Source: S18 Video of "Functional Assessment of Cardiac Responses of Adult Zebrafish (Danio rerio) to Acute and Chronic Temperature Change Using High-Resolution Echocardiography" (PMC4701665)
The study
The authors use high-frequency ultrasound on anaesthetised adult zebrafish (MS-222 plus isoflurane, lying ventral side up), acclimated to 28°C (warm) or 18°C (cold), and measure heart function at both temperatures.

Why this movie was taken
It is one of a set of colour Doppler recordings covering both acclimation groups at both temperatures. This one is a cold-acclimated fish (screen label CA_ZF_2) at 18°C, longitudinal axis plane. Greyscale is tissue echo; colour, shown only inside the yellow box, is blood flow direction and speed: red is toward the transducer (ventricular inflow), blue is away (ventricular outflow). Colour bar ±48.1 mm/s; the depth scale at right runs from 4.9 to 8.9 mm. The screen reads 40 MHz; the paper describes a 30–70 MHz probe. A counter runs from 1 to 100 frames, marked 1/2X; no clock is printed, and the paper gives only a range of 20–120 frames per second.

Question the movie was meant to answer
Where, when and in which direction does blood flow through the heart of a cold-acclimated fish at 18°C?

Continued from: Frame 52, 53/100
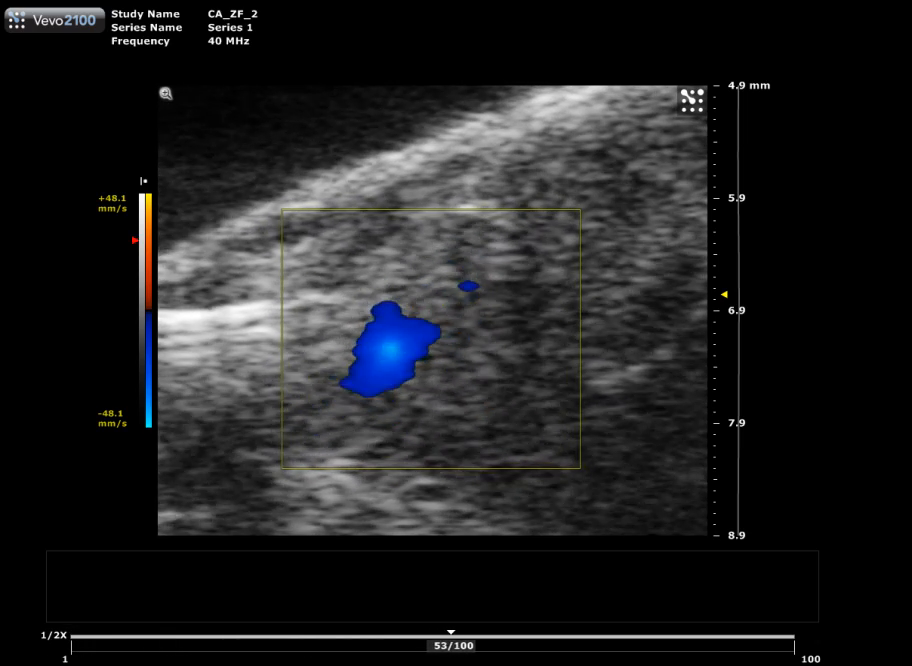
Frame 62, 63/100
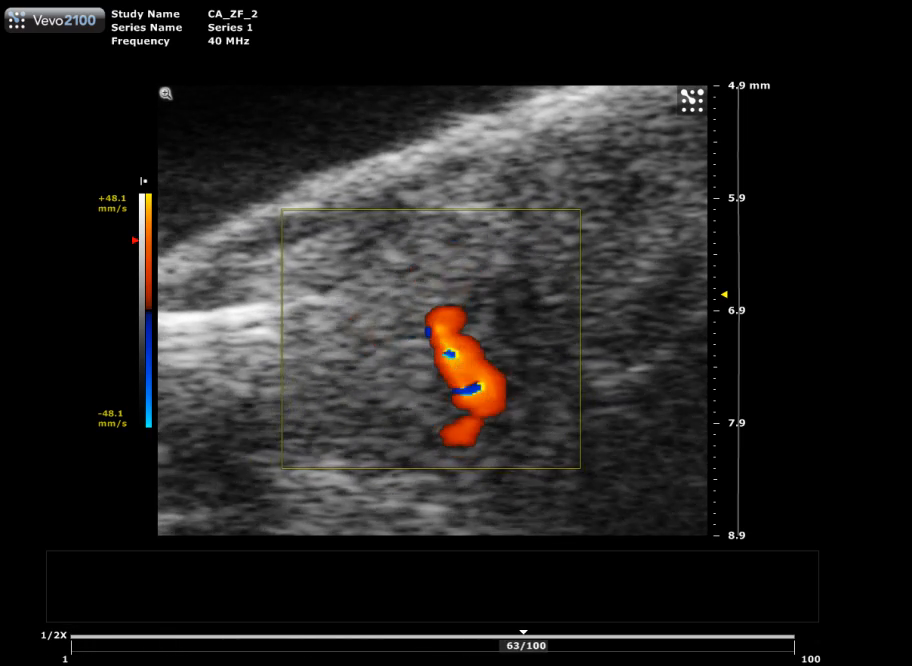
The ventricle has ended its third ejection and rested, and the atrium is now refilling it. Outflow was gone within two frames, with an opposite-sign core again at the outlet in its last frame. In its place a slow patch moved toward the transducer for two frames, ventral to the last outflow near 6.9 mm, shrinking before it vanished. Its return after a third ejection makes noise unlikely. Recoil of the relaxing ventricular muscle, or blood shifting among the trabeculae, could drive it. The elastic bulbus, still pressurised, might instead push a little blood back until the outlet valve seals, but the patch lies on the ventricular side of the outlet core, about 0.3 mm from it.

Flow then stayed undetectable for six frames (roughly 50–300 ms), a third pause with no early filling wave, further favouring filling mainly by atrial contraction. Inflow appeared within one frame at 6.9–8.1 mm. Two small pockets near 7.3 and 7.6 mm, partly rimmed by near-maximum velocity, probably exceed 48.1 mm/s; a third, unrimmed one at the stream's edge may be an eddy. Similar filling at frames 20, 42 and 63 refines the beat to about 21–22 frames.

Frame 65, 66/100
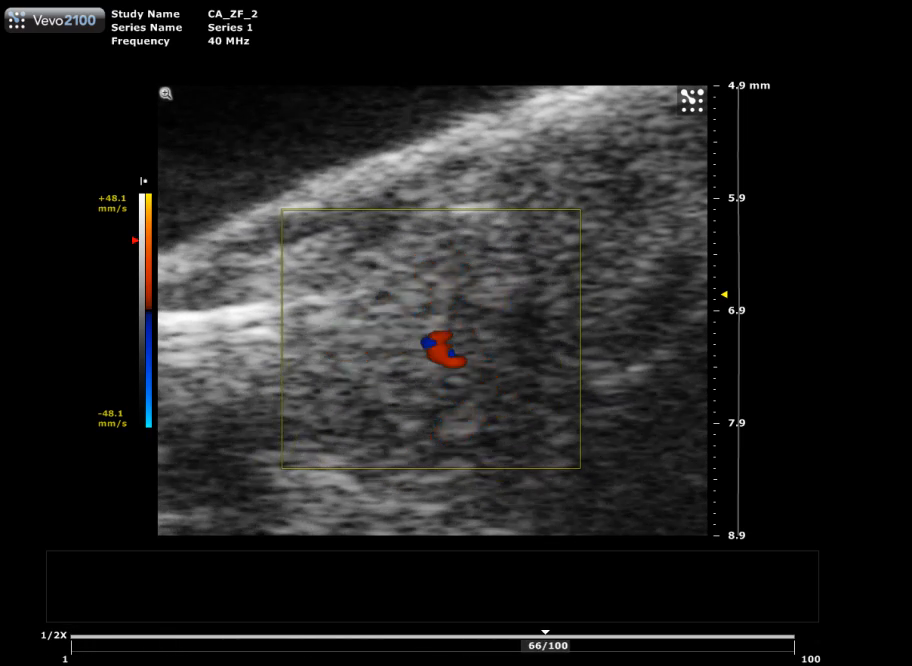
The ventricle is at the end of filling: the atrium has delivered its third recorded surge, and its push is nearly spent. Within one frame (roughly 8–50 ms), inflow spread from the presumed valve into two slower ventricular limbs, spanning 6.4–8.2 mm. Its core at 7.3–7.7 mm grew a near-maximum rim, so blood there probably exceeded 48.1 mm/s. One frame later the atrial side and most of both limbs fell silent; the remaining inflow, near 7.1–7.4 mm, then slowed and shrank, probably as residual motion just inside the ventricle.

Slow opposite-sign flow has lain beside the inflow near 7.1–7.2 mm in all four frames, swelling at peak. This favours a recirculating eddy beside the jet over noise, although leaflet or wall motion could contribute. A second slow pocket near 7.3 mm lacks a clear near-maximum rim and may mark early valve closure. Ejection is not visible. Peak filling at frames 21, 43 and 64 supports a 21–22-frame beat.

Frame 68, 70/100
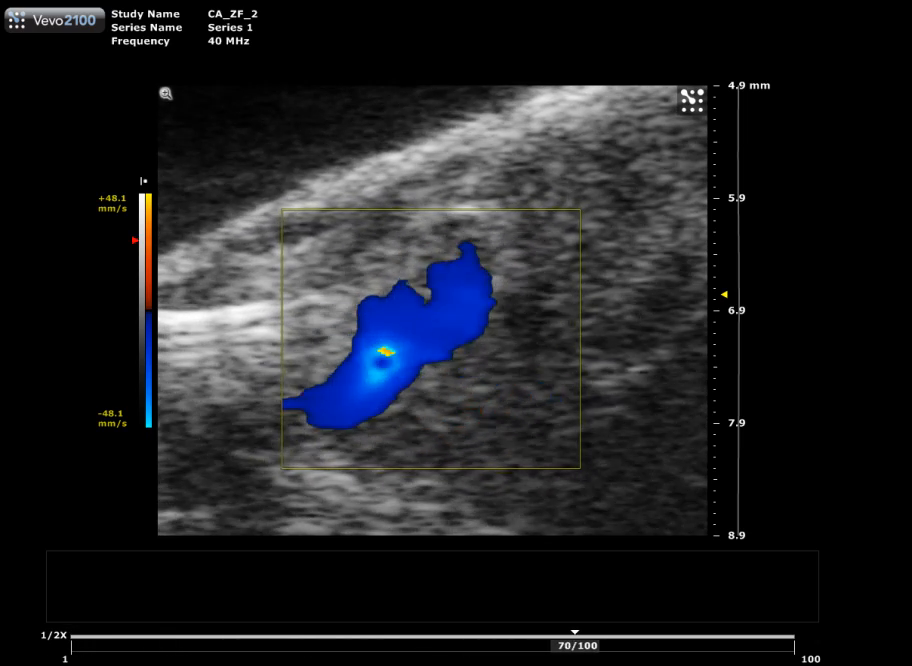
The ventricle has begun its fourth recorded contraction, sealing the atrioventricular valve and driving blood into the bulbus. Within one frame (roughly 8–50 ms) the last inflow gave way to motion away from the transducer, fastest at the deep, atrial end of that path. This followed the slow pocket near 7.3 mm, supporting its reading as early valve closure. One frame later the limbs joined, and blood moved fastest toward both openings, as if the rising pressure briefly pushed on an unsealed inlet and an opening outlet together.

By two frames after that, the inlet spur was gone and all detected flow ran to the outlet, in a stream about 2.2 mm long that reached the edge of the sampled area. A small core near 7.3 mm wraps, so it probably exceeds 48.1 mm/s.

A patch near 7.9 mm moving toward the transducer appeared briefly, as it did at frames 4, 26 and 48. This recurrence in four ejections makes noise unlikely. In other adult zebrafish the atrioventricular ring moves ventrally during systole (PMC5278526), which is toward the transducer here, so the contracting ventricle is probably pulling the atrial wall or drawing in venous blood. The timing again fits a 21–22-frame beat.

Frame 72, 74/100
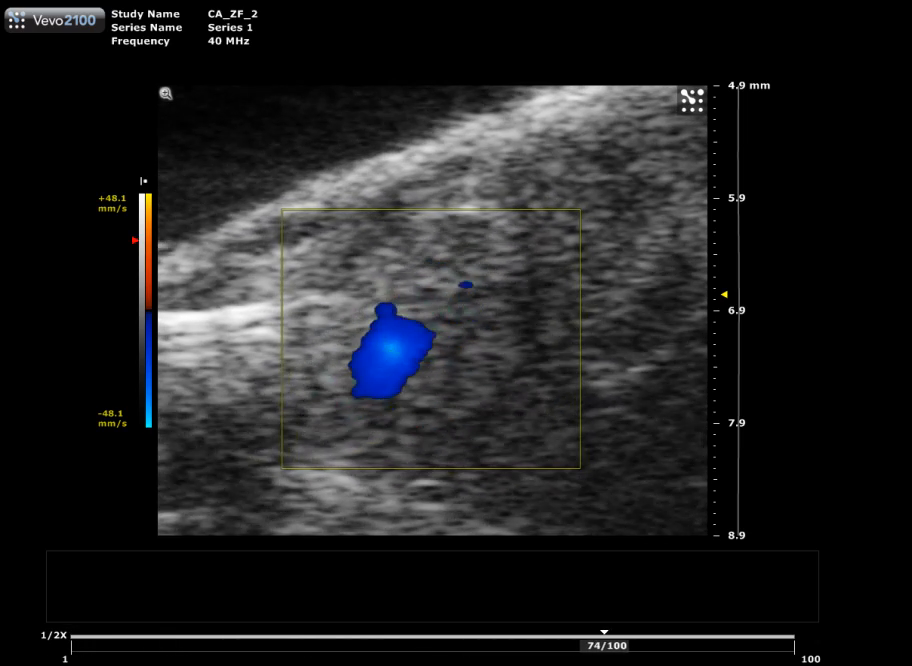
The ventricle has carried its fourth ejection through peak into collapse, and is probably beginning to relax. For about two frames (roughly 17–100 ms) the limbs kept feeding one broad stream, and the wrapped core near 7.25 mm grew slightly, even though the strand reaching the presumed bulbus had already broken off. The push at the outlet therefore outlasted detectable flow at the far bulbus side, where blood probably slows as the channel widens. The core and farther limb then shrank, and within the last frame the stream halved to about 0.9 mm. Its core fell below 48.1 mm/s, leaving a speck in the farther limb.

The fastest point hardly moved this time; instead, the fast zone lost its deeper, bulbus-side part. A changing flow profile therefore explains at least some of the shift seen in earlier beats, weakening the case for outlet movement. The match with frame 53 puts this beat at about 21 frames. No filling or backflow is visible yet.

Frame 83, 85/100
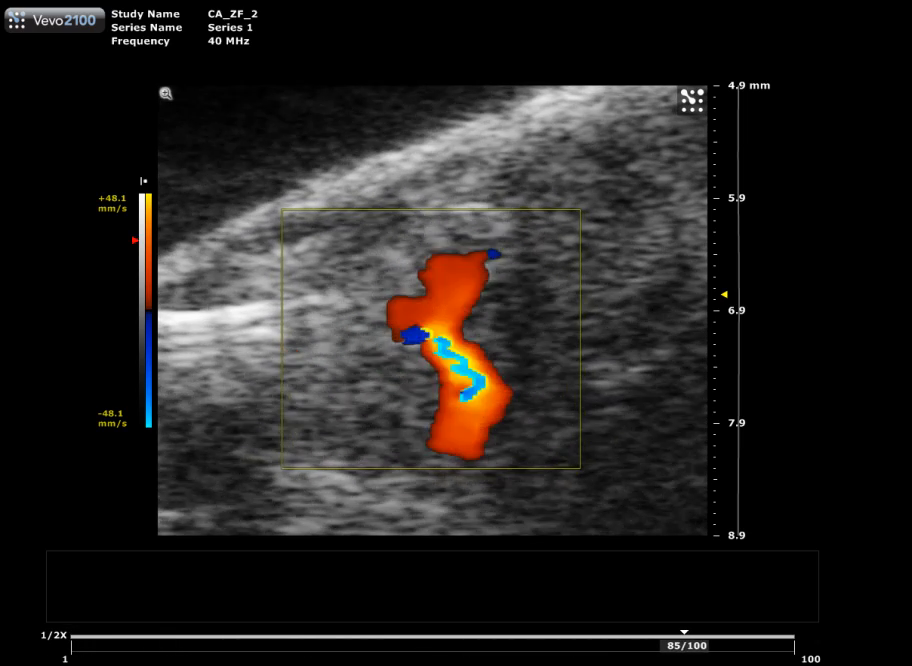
The atrium is at peak contraction, driving its fourth recorded filling surge into a relaxed ventricle. As ejection ended, one slow patch near 6.9 mm moved toward the transducer, as it did after the three previous ejections. It lies on the ventricular side of the outlet rather than at the 7.2 mm core, so recoil of relaxing ventricular muscle is at least as plausible as backflow from the bulbus.

The inflow path then stayed silent for about eight frames (roughly 65–400 ms), a fourth pause without a detectable early filling wave. A lone speck at the sampled edge could be bulbus wall motion or noise.

Within one frame, inflow rose from nothing to span 6.4–8.2 mm, feeding both slower ventricular limbs. Its wrapped core at 7.1–7.7 mm probably exceeds 48.1 mm/s. The opposite-sign pocket beside the jet near 7.1 mm has returned, supporting a recirculating eddy there. Peaks at frames 21, 43, 64 and 85 indicate a steady 21–22-frame beat.

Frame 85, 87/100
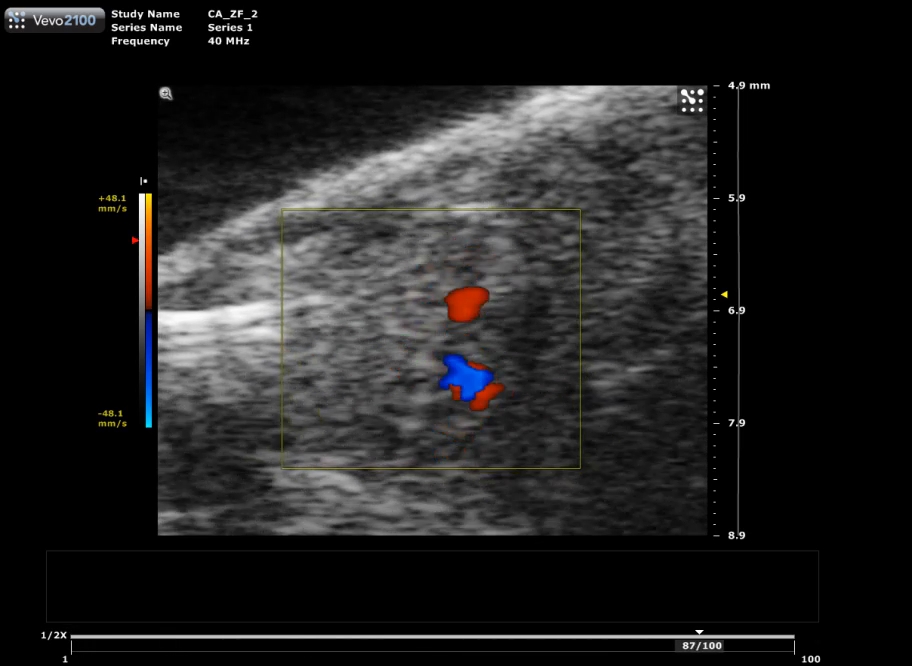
The atrium has finished its fourth recorded filling surge, and the atrioventricular valve is probably beginning to close. The push weakened first at the valve: the core above 48.1 mm/s shrank to a small spot near 7.5 mm, while blood in the side limb spread into a farther lobe, as if more intertrabecular spaces were still filling. Within the next frame (roughly 8-50 ms) the atrial side and most of both limbs fell silent.

Two movements remain, in opposite directions. Blood near 6.8 mm still drifts into the ventricle, while a patch at 7.3-7.7 mm, where the inflow was fastest, moves away from the transducer. Its edges are slow or silent, so this is not wrapped inflow; brief backflow or leaflets swinging toward the atrium are likelier. Atrial relaxation or the first rise in ventricular pressure could drive it, but no ejection is visible.

The pocket near 7.1 mm vanished with the jet, further supporting an eddy.

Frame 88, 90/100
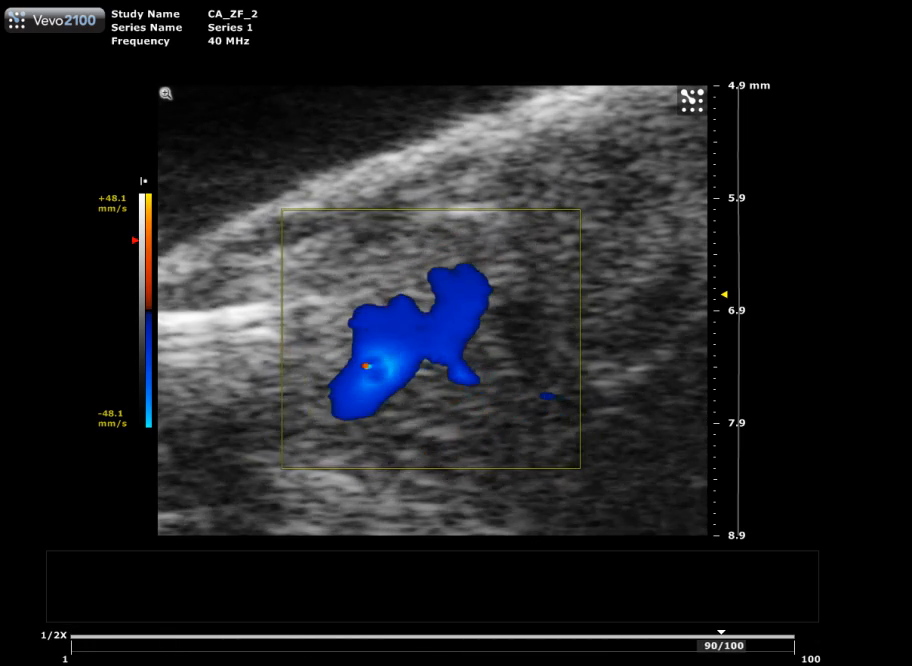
The ventricle has begun its fifth recorded contraction, finishing closure of the atrioventricular valve and opening the way to the bulbus. Filling stopped first: within one frame (roughly 8-50 ms) the last inflow in the ventricle vanished, and the reversed motion on the inlet path narrowed to a thin strip. One frame later that strip lengthened as separate patches in both limbs began moving away from the transducer. Reversal thus preceded visible limb emptying, so atrial relaxation or leaflet closure may start it, with rising ventricular pressure then adding to it.

By the last frame the limbs had joined into a stream about 1.8 mm long, and the fastest blood had shifted from inlet to outlet. A tiny wrapped spot near 7.4 mm suggests speeds just passing 48.1 mm/s. A short inlet spur remains, as at frame 48, so the valve may still be sealing; this match puts the last two beats near 21 frames each.

The deep patch moving toward the transducer did not return, so it is not a constant part of contraction.

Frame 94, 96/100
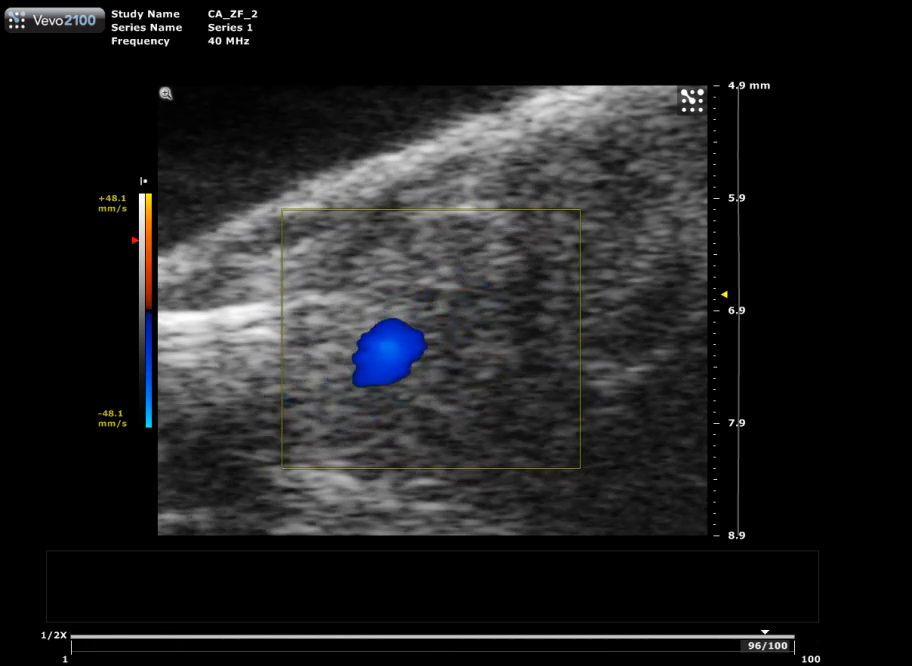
The ventricle has carried its fifth ejection through peak, and its push is now fading, probably as the muscle begins to relax. Within one frame (roughly 8-50 ms) the inlet spur disappeared while outflow continued, suggesting that the atrioventricular valve had sealed. Blood then reached the edge of the sampled area on the presumed bulbus side. That strand thinned and broke, and the farther limb narrowed, while the outlet core still reached about 48.1 mm/s. In the last frame the stream dropped abruptly from about 1.9 to 0.7 mm, leaving slower blood around the outlet.

Only specks of the core wrapped, so its peak speed was near the limit; a weaker ejection or a slight change in alignment could explain this. The fastest point moved from about 7.4 to 7.2 mm, again allowing outlet movement or a changing flow profile.

Visible ejection lasted about seven frames, roughly a third of the 21–22-frame beat. No filling is visible yet.

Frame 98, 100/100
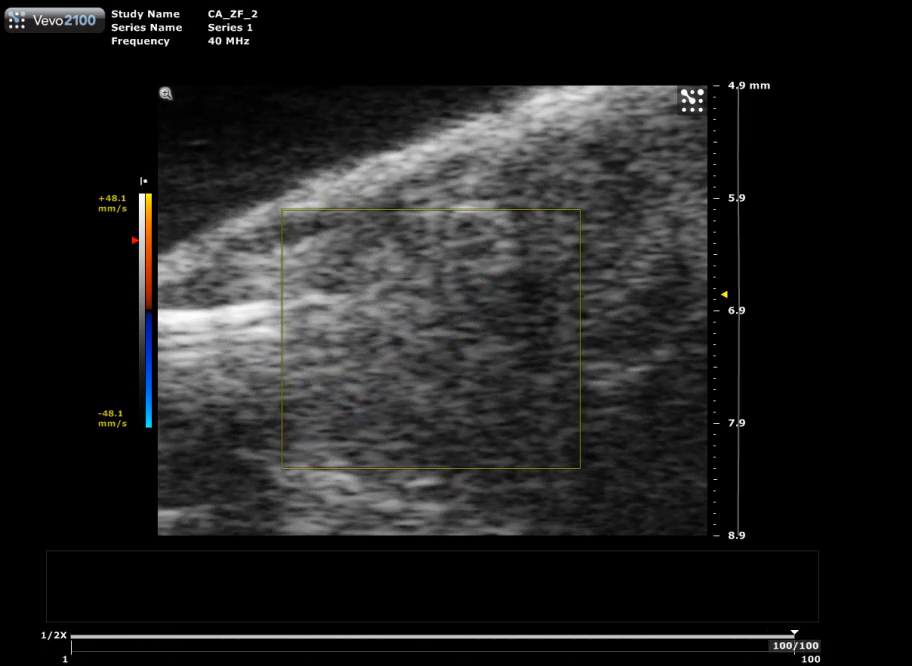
The ventricle has finished its fifth ejection and entered the quiet part of diastole. Outflow shrank within one frame (roughly 8-50 ms) to a remnant near 7.3 mm, at the outlet, then vanished. While that remnant still moved away from the transducer, a slow patch near 6.9 mm began moving toward it. The patch grew to about 0.3 mm over the next frame, then disappeared.

This patch has now followed all five ejections, but here it clearly overlaps the last outflow. Blood returning from the bulbus should reverse at the outlet first, so recoiling ventricular muscle, or blood shifting among relaxing trabeculae, now seems likelier than bulbus backflow.

The last two frames show no flow, and the next atrial surge would fall after the recording ends. Across the movie, this heart fills in brief late-diastolic surges, probably atrial, ejects by a separate route, then pauses. Without a known frame rate or the companion recordings, neither heart rate nor an effect of cold acclimation can be judged.

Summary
The ventricle received blood through one opening and ejected it through another, in a cycle repeating every 21–22 frames. That is roughly 0.2–1.1 s at the paper's frame rates, probably toward the longer end, because adult zebrafish hearts beat about 80 times a minute at 22°C (PMC7219707). The atrium, probably contracting, drove brief inflow that rose from nothing within one frame, peaked at about frames 21, 43, 64 and 85, and collapsed one or two frames later. Blood spread from the atrioventricular opening into two slower ventricular limbs, probably intertrabecular spaces. Flow on the inlet path then turned weakly away from the transducer as the valve probably closed. The contracting ventricle emptied its limbs into a single stream toward the bulbus arteriosus (about frames 4–10, 26–32, 48–54, 69–75 and 90–97). Ejection faded as the muscle probably relaxed, a small patch moved briefly the other way, and detectable flow then stopped for about six to eight frames before the next surge. Four full filling surges and five ejections were recorded. Timing stayed steady, although the fifth ejection barely exceeded 48.1 mm/s. The movie ends in a pause.

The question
The movie answers most of this. Filling blood moves toward the transducer from about 8.2 to 6.2 mm deep, fastest near 7.3–7.7 mm (frames 21, 43, 64, 85). Ejected blood moves away along a separate oblique route, fastest near 7.2–7.5 mm (frames 4, 26, 48, 70, 90). The labelled greyscale recording carrying the same fish's label at 18°C (S9) places the atrium and bulbus at the deep ends of these two routes, once its roughly 0.3–0.5 mm deeper position is allowed for. The valves themselves are not resolved. Order is also clear: inflow, brief reversal, outflow, pause. Absolute timing is not, because no frame rate is given, and wrapping hides peak speeds. One fish cannot show an effect of acclimation or temperature.

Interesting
1. The ventricle shows no early filling wave in four diastolic pauses. Strong reliance on atrial contraction is normal in adult zebrafish, where the early-to-atrial ratio can be as low as 0.06 (PMC5278526), so slow relaxation need not be invoked. Yet another cold-acclimated fish (S17) and a warm-acclimated one (S13), both at 18°C and nearly the same velocity scale, show slow inflow of about 6–9 mm/s before the atrial surge. The absence here is therefore probably individual or a matter of beam alignment, not a fixed effect of cold acclimation. Pulsed-wave Doppler at the inlet with ECG, in several fish, would test this.

2. Flow on the inlet path turns weakly away before ejection, most clearly in the later four beats, at up to about 12–31 mm/s (for example frames 87–89). This could be slight regurgitation or leaflets swinging shut. A separate step of this kind was not evident in the beats examined from S17 and S13, so it may be particular to this fish or view. The reversal is convincing; its cause is uncertain. High-frame-rate valve imaging with ECG could separate them.

3. A slow patch near 6.9 mm moves toward the transducer as ejection ends, in all five beats, overlapping the last outflow in the fifth. Similar slow motion appears in the ventricular limbs, away from the outlet, after ejection in S13 and S17. Ventricular recoil or blood shifting between trabeculae therefore seems likelier than bulbus backflow, with moderate confidence. Tissue Doppler or speckle tracking of the wall, paired with outlet-valve imaging, would distinguish them.

